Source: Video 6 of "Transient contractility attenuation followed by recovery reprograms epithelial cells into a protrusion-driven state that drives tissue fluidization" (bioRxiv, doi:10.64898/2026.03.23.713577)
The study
The authors treat MDCK epithelial cells (dog kidney line) with the myosin II inhibitor blebbistatin for 16 h, wash it out, allow 4 h recovery and reseed them (blebbistatin-washout, BWO). Controls get DMSO and the same washout (DWO). They study cell shape, mechanics, migration and ERK signalling.

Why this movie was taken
It is one of a set of inhibitor tests asking which upstream inputs control ERK in each population. Left panel DWO, right panel BWO, both confluent monolayers. The EGFR inhibitor erlotinib (500 nM) is added at time zero. Cells express EKAREV-NLS, a nuclear FRET biosensor for ERK activity, so only nuclei are visible. Hue shows the FRET/CFP ratio (ERK activity) and brightness the FRET-channel intensity; no colour scale is printed, but warmer colours probably mean higher activity. Confocal imaging, 20x objective; printed clock from -180 to 360 min, about 5 min per frame. Scale bar 100 µm.

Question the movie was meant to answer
Does blocking EGFR change ERK activity or cell movement in either monolayer, and do the two respond alike?

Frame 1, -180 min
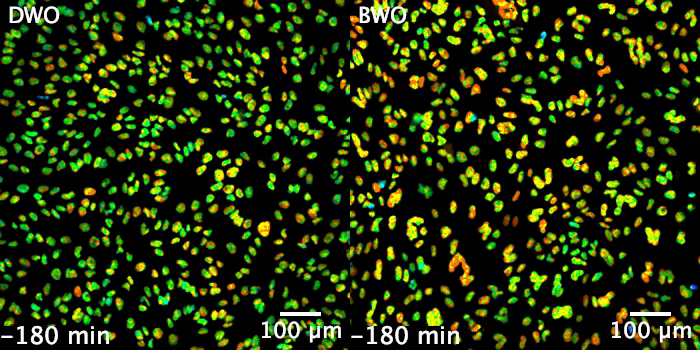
These are MDCK kidney epithelial cells, which form a flat sheet joined by cell-cell junctions and pull on each other with actomyosin. In such sheets, EGFR ligands shed from a cell's surface activate its own and its neighbours' receptors, and Ras, Raf and MEK relay that signal to ERK. ERK in turn promotes protrusion and movement, and stretching can feed back onto ERK. EKAREV-NLS reports the balance of ERK phosphorylation and phosphatase activity in each nucleus. Erlotinib, which blocks the EGFR kinase, will test how much of that activity depends on the receptor.

Three hours before the drug, ERK is active but uneven in both sheets, with high and low nuclei intermixed. BWO nuclei sit at a somewhat higher ratio on average than DWO nuclei, assuming warmer means more active, so the sheets probably start from different baselines. DWO nuclei are mostly small, single ovals. Many BWO nuclei are large, lobed or in touching clusters, including one long bent chain. Myosin II drives the cytokinetic ring, so 16 h of blebbistatin probably left cells that copied their DNA without dividing, becoming binucleate or polyploid. Without a membrane marker, some clusters could be separate cells packed together. Movement cannot be judged from one frame.

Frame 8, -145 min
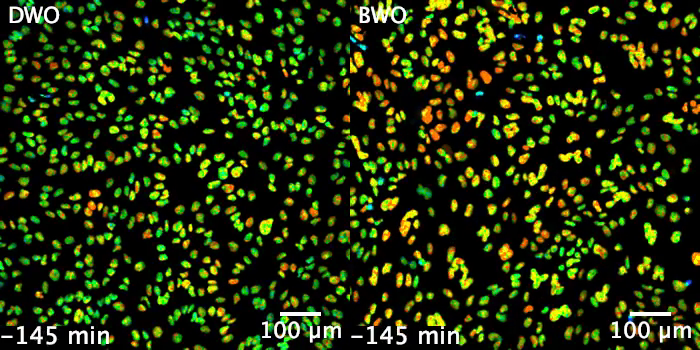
In BWO, ERK switches on in a local patch of neighbouring cells while most DWO cells only rise and fall singly or in twos and threes. The BWO patch forms by about -160 min and still holds a high FRET ratio at -145 min. Activation clustered this way suggests a signal passing between cells.

Two nuclei beside the patch hint at a source. One is blurred and low-ratio and fades as a nucleus next to it rises sharply; another shrinks into a compact, low-ratio bar near the other high nuclei. Both are probably dying or being extruded, though this is unproven without a death marker. In another epithelium, MCF10A, apoptotic cells trigger ERK waves around them (PMC11308913). Stretch from a lost cell could contribute.

The long bent BWO nuclear chain falls from high to intermediate ratio, so high ERK there is not fixed.

The sheets also move differently before any drug. BWO nuclei travel at a median of about 18 µm/h, against about 10 µm/h in DWO, and local groups of BWO cells shift together by up to 24 µm in 35 min. BWO cells therefore stream collectively, keeping most neighbours because those neighbours move with them.

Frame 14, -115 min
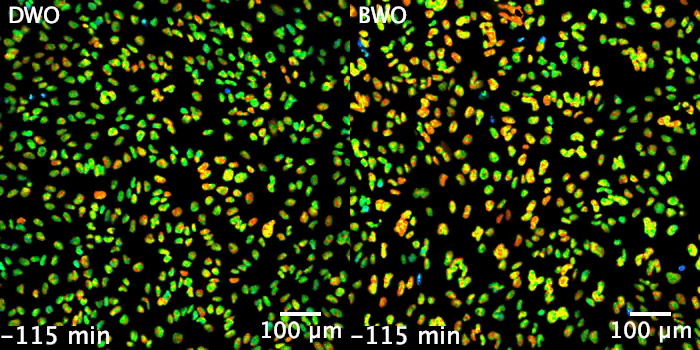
ERK activation in the BWO patch is transient: most of its cells stay at a high FRET ratio until about -125 min, then drift toward intermediate values, leaving only a few high nuclei at -115 min. Fading over tens of minutes without any drug fits a pulse that ends itself, probably through ERK feedback on Raf or SOS, receptor internalisation and phosphatases, though a dwindling local ligand supply would look similar.

DWO cells do this too, on a smaller scale: a few neighbours bordering a nucleus-poor area rise together from about -125 min.

Elsewhere in BWO, a compact, very low-ratio nucleus, perhaps from a dying cell, separates from a large nucleus without a high-ERK patch forming around it. This weakens the idea that every such cell triggers its neighbours. Several lobed nuclear clusters stay together as units, consistent with multinucleate or polyploid cells. BWO cells keep streaming at about 19 µm/h, with neighbours sharing a direction, while DWO cells move at about 12 µm/h in shorter, less aligned paths.

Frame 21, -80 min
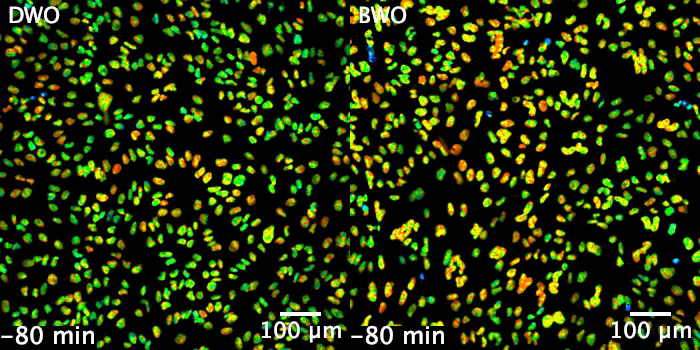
BWO starts another local ERK pulse before any drug is present. Around a multilobed nucleus, several closely spaced nuclei climb from intermediate to high FRET ratio by about -90 min and are still raised at -80 min. The nearby arc-shaped nuclear chain also rises, its lobes increasing roughly together. That is expected if they share one cytoplasm, which strengthens the multinucleate reading without proving it. Elsewhere two dim, high-ratio nuclei fall, so new pulses start as others end and the sheet as a whole stays high.

No low-ratio compact nucleus clearly precedes this pulse, so locally shed EGFR ligand or stretch could equally have started it. At another BWO site, a low-ratio nucleus appears near -105 min and becomes a string of fragments, probably apoptosis. Its lobed neighbour was already high, so the death need not have raised it.

In DWO, a large cell with a multilobed nucleus probably enters mitosis: at -85 min its nuclear sensor suddenly spreads through a broad cell outline, as happens when the nuclear envelope breaks down, and the cell contracts into a tailed, rounded body by -80 min. DWO therefore also contains some polyploid or multinucleate cells. BWO cells keep streaming at about 16 µm/h, against about 11 µm/h in DWO.

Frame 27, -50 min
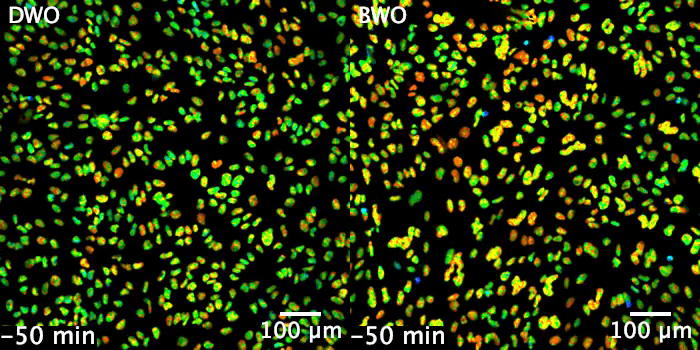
ERK pulses keep ending and restarting in different cells of both sheets, still without drug. In BWO, a large multilobed nucleus falls from a high to an intermediate FRET ratio by about -65 min, while a broad nucleus beside it and a few others rise and remain high at -50 min. This order would fit activity passing between neighbours, through shed EGFR ligand or pulling, but independent pulses could look the same.

Duration also differs between cells. Two large round BWO nuclei stay high throughout, whereas a lobed nucleus nearby stays low, so neighbouring cells do not simply share one ERK level.

DWO behaves similarly: high nuclei along a nucleus-poor area mostly decline, and a small group elsewhere rises from about -70 min. The large, probably mitotic DWO cell shifts toward its neighbours and is still rounded at -50 min, so its division looks slow. A smaller lobed nucleus near it spreads its sensor in the same way at about -70 min, at a high ratio, probably also entering mitosis.

A compact low-ratio BWO nucleus persists without a surrounding high-ERK patch, further evidence that probable death is not always a trigger. BWO cells move about 17 µm/h in locally aligned streams, DWO cells about 11 µm/h.

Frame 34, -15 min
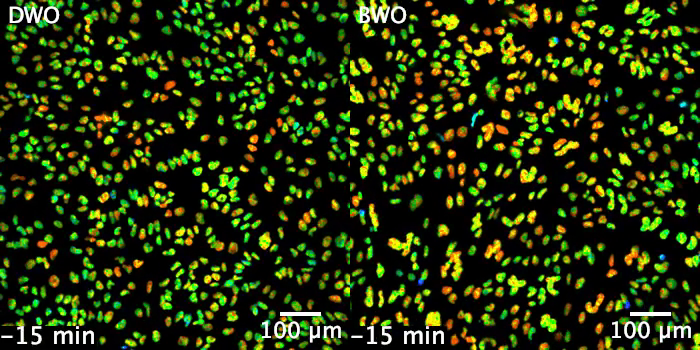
BWO cells again raise ERK locally, this time beside a probably dying cell. An elongated nucleus touching a compact low-ratio body falls to a very low FRET ratio between about -45 and -30 min and persists as a thin bar, which suggests nuclear collapse. The lobed cluster next to it starts rising by about -45 to -40 min, and the oval nucleus against that cluster is strongly raised by -15 min. Shed EGFR ligand or local stretch could link these events, but other nearby cells change little and the rise begins before the collapse is complete. A second, blurred BWO nucleus drops abruptly from high to low ratio between -40 and -30 min; the two round nuclei beside it were already high, so its collapse cannot have started their activity.

In DWO, the large mitotic cell spreads out from about -45 min, and by -15 min its sensor has returned to one lobed nucleus plus a few small ones, all at high ratio. This suggests an abnormal, perhaps multipolar, division. The smaller dividing cell leaves two small high nuclei, so some high-ratio DWO clusters follow mitosis rather than neighbour signalling.

BWO cells move at about 19 µm/h, and in part of the sheet they circle a common centre, a collective swirl that DWO does not match. Both sheets approach erlotinib with ERK still fluctuating and BWO higher on average.

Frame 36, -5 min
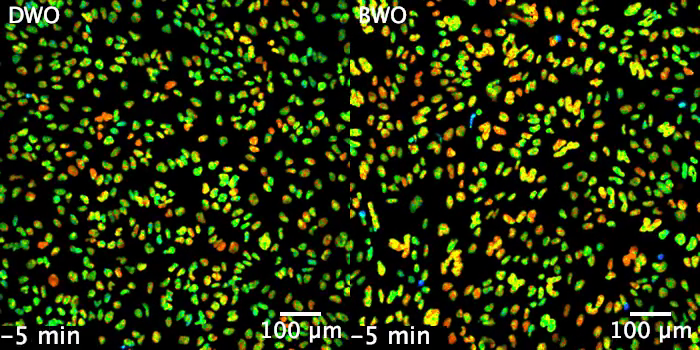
Both sheets reach the last minutes before erlotinib with ERK still pulsing and no shift of either population as a whole, so this is a useful baseline: BWO remains higher on average, and recognisable nuclei barely move in 10 min.

In BWO, the response beside the collapsed, bar-shaped nucleus seems to be levelling off. The oval nucleus stays strongly raised, while the lobed cluster eases slightly toward intermediate FRET ratio. The bar itself drops further, and the other collapsing nucleus thins to a faint remnant, strengthening the reading that both cells are dying. Their very low ratios may reflect biosensor breakdown or loss as much as low ERK. The two round nuclei beside that remnant decline modestly rather than rise, so its collapse triggers no visible new pulse.

In DWO, the lobed and small nuclei re-formed after the abnormal division stay high together, as expected if they still share one cytoplasm. A round nucleus elsewhere rises, and part of the recently activated row falls, consistent with asynchronous pulses continuing.

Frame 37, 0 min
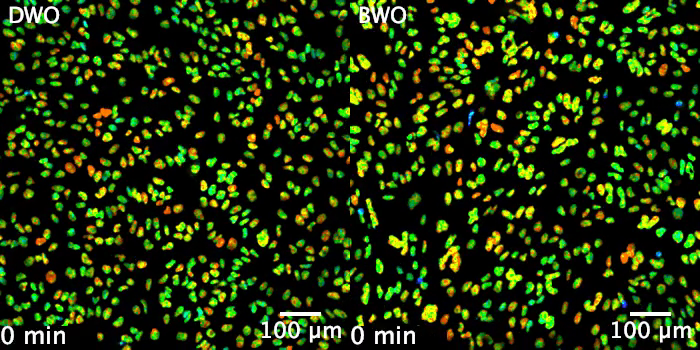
ERK ratio drops across the whole BWO sheet in the single frame of erlotinib addition: about three quarters of tracked nuclei move toward a lower ratio in 5 min, in every part of the field, including a round lobed nucleus, a V-shaped multilobed one and a W-shaped cluster. Earlier declines were local and asynchronous, so this breadth means a shared cause. EGFR kinase inhibitors can silence signalling within minutes, but a disturbance from adding the drug is at least as likely. In a companion movie with a different inhibitor, the DWO sheet makes a similar one-frame step at addition. A small optical change could also contribute.

The fall is incomplete. Nuclei beside the collapsed bar-shaped one stay strongly raised, the arched cluster remains fairly high, and a small spindle nucleus rises. DWO shows no comparable drop: its nuclei rise and fall in nearly equal numbers, and its small high-ERK cluster persists.

Nuclei in both panels shift the same way by about 9 µm, which is dish movement rather than migration; neighbours keep their arrangement.

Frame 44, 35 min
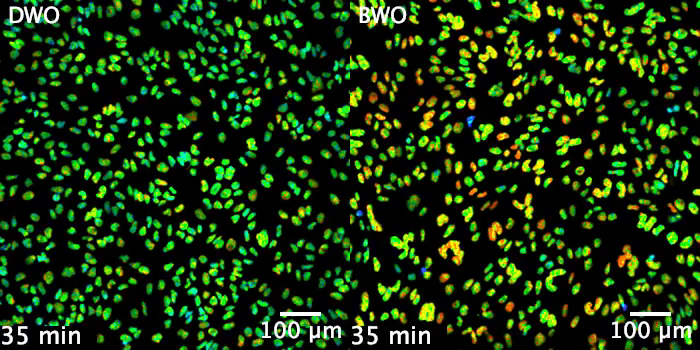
ERK falls across almost the whole DWO sheet while BWO keeps most of its activity, so the two populations depend on EGFR very differently. DWO ratios are already falling at 5 min, are mostly low by 20 min and level off by about 30 min. Without receptor signalling, phosphatases probably outpace MEK in DWO, leaving a lower basal level. The lobed and small nuclei left by the abnormal DWO division lag behind but fade too.

BWO stays at the slightly lower level reached at 0 min and falls little further. A one-frame step that then stops does not resemble the graded DWO response, so it was probably mainly a disturbance from drug addition, though a small rapid EGFR-dependent component cannot be excluded. The arched nuclear cluster stays high and a lobed cluster nearby strengthens, even as the V-shaped one and the lobed cluster beside the collapsed nucleus decline. A small group of neighbours elsewhere rises by about 20 min, so pulses still start under erlotinib. This weakens shed EGFR ligand as the necessary trigger in BWO. Other receptors, or integrin–Src signalling, could drive MEK; incomplete EGFR block remains possible.

BWO cells keep streaming at about 15 µm/h, with one region moving up to about 20 µm together, against about 10 µm/h in DWO.

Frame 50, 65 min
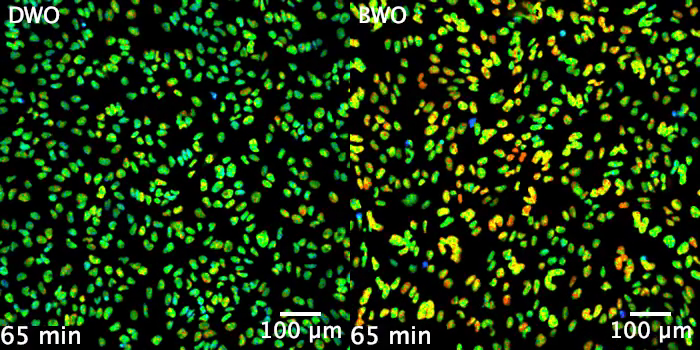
The drug has now separated the two sheets: DWO cells stay at low ERK with no sign of recovery, while BWO cells hold a higher FRET ratio more than an hour after EGFR block. BWO remains somewhat below its pre-drug average but is edging upward, so a merely slow response to erlotinib becomes less likely. The lack of rebound in DWO suggests that other inputs there do not quickly replace EGFR, although scattered nuclei keep raised ratios. In other work, MDCK cells genetically lacking EGFR kept their basal ERK activity (PMC8548211), so these cells can use other inputs.

BWO activity is still adjustable rather than locked on. The arched cluster and the lobed cluster near it ease from high toward intermediate, the latter mostly after about 50 min, while two small neighbouring nuclei stay high throughout. EGFR-independent drive to MEK, balanced by phosphatases, could do this, but receptor block itself is not measured.

The V-shaped cluster's lower lobe draws away and ends at a higher ratio than the rest, so it may belong to a neighbouring cell. BWO cells move at about 18 µm/h in aligned streams, their pre-drug pace, whereas DWO cells have slowed to about 8 µm/h.

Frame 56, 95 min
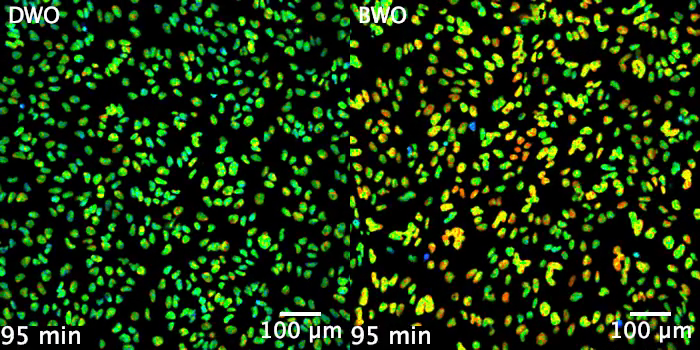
BWO cells keep adjusting ERK 95 min into EGFR block, while DWO cells stay near their low level with only isolated raised nuclei. In BWO, the arched multilobed cluster climbs back modestly from an intermediate FRET ratio from about 80 min and is raised by 95 min. A curved nucleus nearby straightens and eases down, and a compact group of small nuclei stays high throughout. The arched cluster had been declining at 65 min, so its small rebound argues against a slow, one-way loss of activity there. EGFR-independent input to MEK with local feedback could produce this.

The arched and cross-shaped clusters, the low-ratio remnant between them and lobed nuclei nearby drift the same way by roughly 10–25 µm, keeping their arrangement, while the persistent high group barely moves. They belong to a stream that has moved in roughly this direction since drug addition, so BWO collective migration persists without EGFR activity or with very little of it. Across the sheets, BWO cells move at about 18 µm/h and DWO cells at about 9 µm/h, with no comparable stream in DWO. Shared motion alone cannot show whether ERK drives the movement, or the movement drives ERK.

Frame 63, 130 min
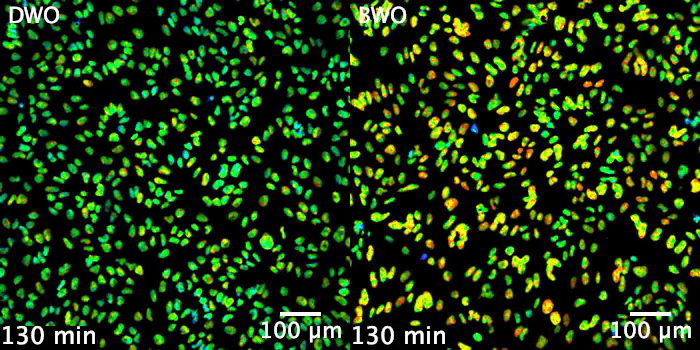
BWO cells continue redistributing ERK activity more than two hours into EGFR block, whereas DWO cells remain near their low level. In BWO, the arched multilobed cluster eases gradually from a high toward an intermediate FRET ratio, so its rebound was temporary. The neighbouring cross-shaped cluster edges upward instead, and a separate lobed cluster becomes clearly raised by about 120 min, followed by a few nuclei elsewhere. Meanwhile, the compact group of small nuclei remains high with only modest variation. This combination of changing and sustained activity fits EGFR-independent input to MEK, with feedback and phosphatases setting how long each cell stays active; which receptor or mechanical input supplies that drive is unresolved.

The low-ratio compact remnant persists without raising all its neighbours. The cross-shaped cluster keeps travelling with its stream, by about 27 µm, while the arched one moves only about 12 µm in another direction and so drops out of it. Cells just ahead still move together by about 20 µm. BWO as a whole moves at about 16 µm/h, roughly twice DWO, where nuclei mostly keep their neighbours.

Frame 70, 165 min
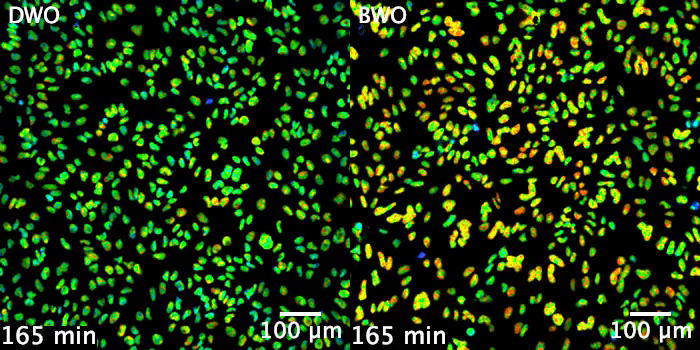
DWO cells can still raise ERK locally during erlotinib, even though most of the sheet stays low. A short row of touching or nearby DWO nuclei changes from a low FRET ratio to a clearly raised one by about 150 min and remains raised at 165 min. Incomplete EGFR block, another receptor or local stretch could each supply this input.

In BWO, high ERK remains widespread but uneven in time. An elongated nucleus rises around 140 min, then falls within about 10 min, which suggests rapid phosphatase action or feedback. The small-nucleus group stays largely high and the arched cluster remains intermediate to high. The cross-shaped cluster holds or slightly raises its ratio while a nucleus against it becomes lower, so contact alone does not equalise ERK.

That cluster advances by roughly 20 µm while the arched one hardly moves. Elsewhere, other groups of BWO cells move together by up to 20 µm, so streaming has shifted to new parts of the sheet rather than stopped. BWO cells move at about 17 µm/h, DWO cells at about 8 µm/h.

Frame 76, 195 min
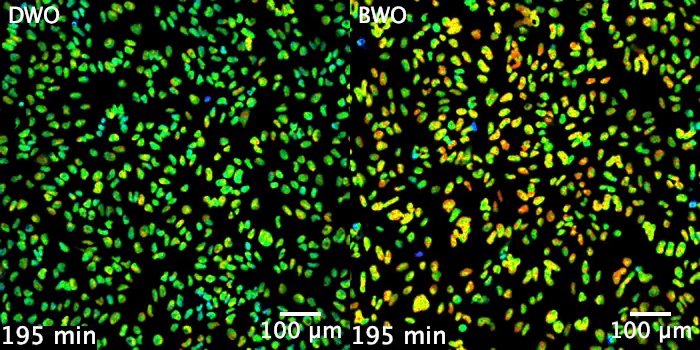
BWO cells still start sustained ERK activation more than three hours into EGFR block. The clearest case is a ring-like, multilobed nuclear cluster that climbs from an intermediate FRET ratio at 165 min to a clearly high one by about 180–185 min, then stays there. Its lobes rise together, as expected if they share one cytoplasm, while several close neighbours stay intermediate. This suggests cell-autonomous drive to MEK, or an input felt mainly by that cell, rather than a wave spreading through the sheet.

A compact, very low-ratio body, probably a dead cell remnant, persists throughout without a ring of newly raised nuclei, so lingering debris does not visibly sustain ERK around it.

In DWO, the recently activated row eases back toward the sheet's low level, so that escape from erlotinib was transient. A few scattered nuclei look slightly higher at 195 min, too little to call recovery. One small nucleus left by the earlier abnormal division condenses at a very low ratio, probably the start of that cell's death.

High ERK in BWO is still accompanied by faster, directed motion: about 18 µm/h with neighbours partly aligned, against about 9 µm/h in DWO.

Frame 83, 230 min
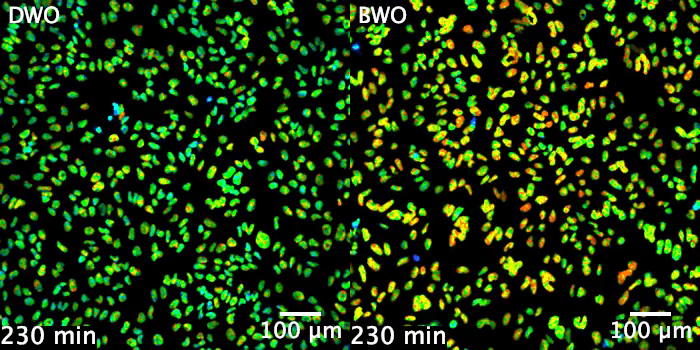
BWO cells keep ERK raised almost four hours into EGFR block, while most DWO cells stay low, so the different dependence on the receptor has lasted. In BWO, the paired, elongated nuclei remain at a high FRET ratio throughout. The lower part of the rod-shaped nucleus beside them rises only near 220 min, while its upper part stays intermediate, so these may be two cells. The W-shaped cluster eases and its lobes loosen, and the row of three parallel nuclei stays comparatively low. EGFR-independent drive therefore still differs from cell to cell. BWO cells also stream strongly, at about 19 µm/h against about 8 µm/h in DWO, with one group moving together by about 25 µm.

In DWO, the cell that divided abnormally before the drug probably dies. Its small outer nuclei shrink at a very low ratio first; its lobed nucleus drops abruptly to a very low ratio between 215 and 220 min and then breaks up. Death hours after a failed division fits mitotic catastrophe, although erlotinib's loss of survival signalling could contribute, and biosensor breakdown may exaggerate the low ratio. One raised nucleus lies against it, but no ring of activated neighbours forms.

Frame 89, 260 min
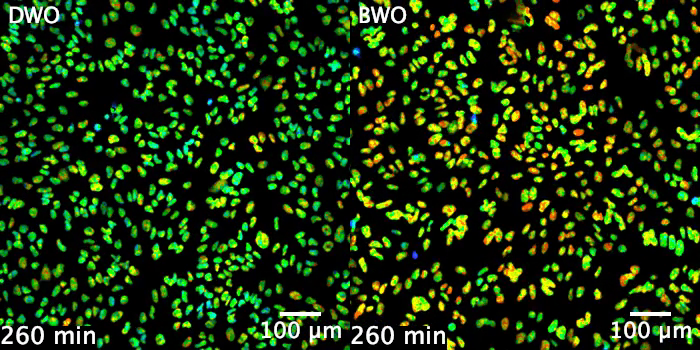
BWO cells keep switching ERK up and down more than four hours into EGFR block, while most DWO cells stay low. One BWO V-shaped nucleus climbs from an intermediate to a high FRET ratio within 5 min, then eases back by about 245 min. The large paired nucleus farther away stays high until about 250 min and declines only near the end, mostly in its upper lobe. The row of three parallel nuclei beside a lobed cluster remains low even as that cluster rises modestly. Brief and prolonged activity side by side suggests that EGFR-independent input and feedback are set largely cell by cell.

In DWO, a few neighbouring nuclei that began rising about 230 min are clearly raised around 240 min and then partly ease, another small, local escape. The fragmented low-ratio cluster fades to faint remnants by about 245 min, supporting cell death and clearance or extrusion, and still no ring of activated neighbours appears.

BWO cells still move at about 16 µm/h, twice the DWO speed, and one group streams by about 23 µm in 30 min, though alignment between neighbours is weaker than before. BWO's motile state therefore continues alongside its high ERK.

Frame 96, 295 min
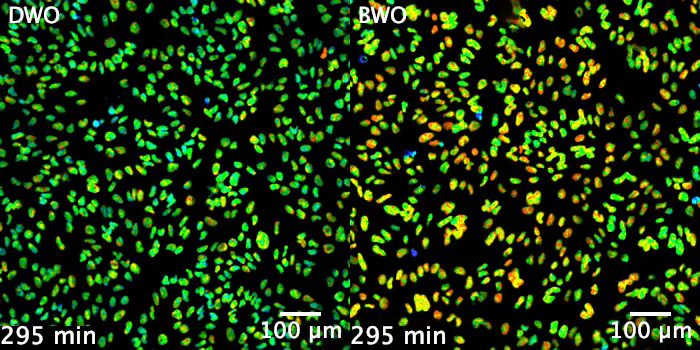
BWO cells can still switch ERK back on nearly five hours into EGFR block, while DWO cells stay near their low level. The large paired BWO nucleus eases further to an intermediate FRET ratio at about 270–280 min, then climbs from about 285 min and is raised again at 295 min, though below its earlier peak. The row of three parallel nuclei remains low beside its brighter-ratio lobed neighbour. Renewed activity in the same cell fits continuing EGFR-independent drive to MEK, adjusted by feedback and phosphatases.

Elsewhere in BWO, a dim, low-ratio nucleus becomes a compact, very low-ratio body by about 270 min, probably a dying cell. Several nuclei on one side of it stand out as a high group by about 285 min. If linked, pulling or a ligand acting through another receptor could carry the signal despite erlotinib; but some nuclei there were already raised, and no complete ring forms.

In DWO, the recently raised neighbours mostly ease, again a temporary escape. DWO cells move at about 8 µm/h, whereas one BWO stream carries its cells together by up to 27 µm in 35 min, so collective migration in BWO is still vigorous.

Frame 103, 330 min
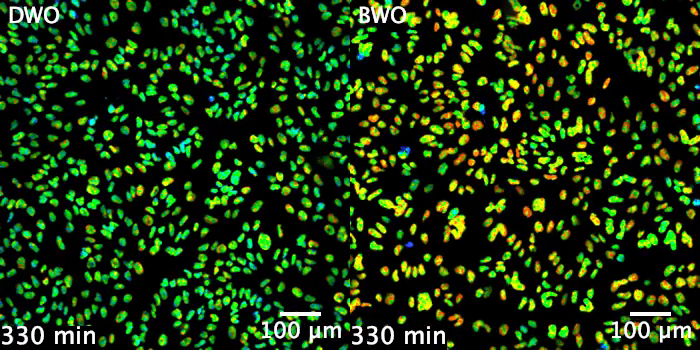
BWO cells keep ERK raised and unevenly distributed five and a half hours into EGFR block, while DWO cells remain near their low level with only scattered raised nuclei. The large, irregular multilobed BWO cluster holds a high FRET ratio throughout, yet the elongated nucleus pressed against it falls from intermediate to low by 330 min. Activity therefore does not simply pass by contact, which again favours EGFR-independent drive to MEK set largely within each cell. A separate lobed cluster below it eases from high toward intermediate as its shape changes, so sustained activity is still reversible.

The compact, very low-ratio BWO body, probably a dead remnant, persists without a ring of activated neighbours; one small nucleus near it instead dips around 305–310 min and partly recovers.

In DWO, dim, blurred bodies appear briefly where single nuclei had been, probably cells entering mitosis and releasing the nuclear sensor, although focus changes could look similar. If so, DWO cells still divide under erlotinib. BWO cells continue to move at about 15 µm/h in local streams of up to about 23 µm, twice the pace of DWO.

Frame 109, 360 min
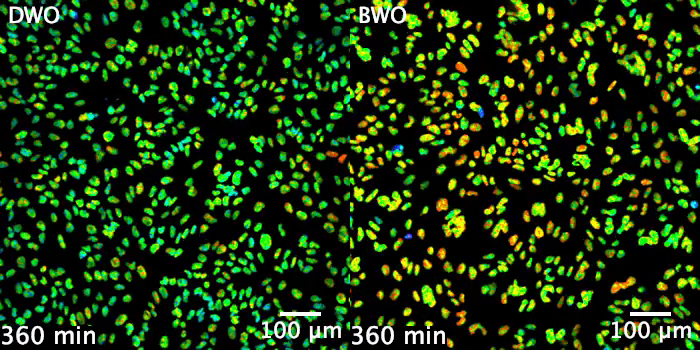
BWO cells still hold ERK well above DWO cells six hours into EGFR block, so their reduced dependence on the receptor lasts to the end of the movie. The large multilobed BWO cluster stays at a high FRET ratio as its lobes open into a ring-like arrangement, and a rounded nucleus beside it climbs further by 360 min. The elongated nucleus pressed against the cluster recovers from low to intermediate by about 340 min. Its low phase was therefore brief, and weaker evidence against coupling by contact than I suggested at 330 min.

In DWO, two neighbouring elongated nuclei that had been low rise in turn: one is partly raised by 350 min and both are at a very high ratio at 355 and 360 min. Both keep their intact, in-focus shape, so this is more likely a local ERK escape, perhaps passed between neighbours, than mitosis.

BWO cells still move at about 15 µm/h with neighbours partly aligned, although the streams are weaker than earlier, against about 8 µm/h in DWO. Erlotinib thus separates the sheets further by ERK activity without stopping BWO's faster collective movement. What sustains BWO ERK is not identified here.

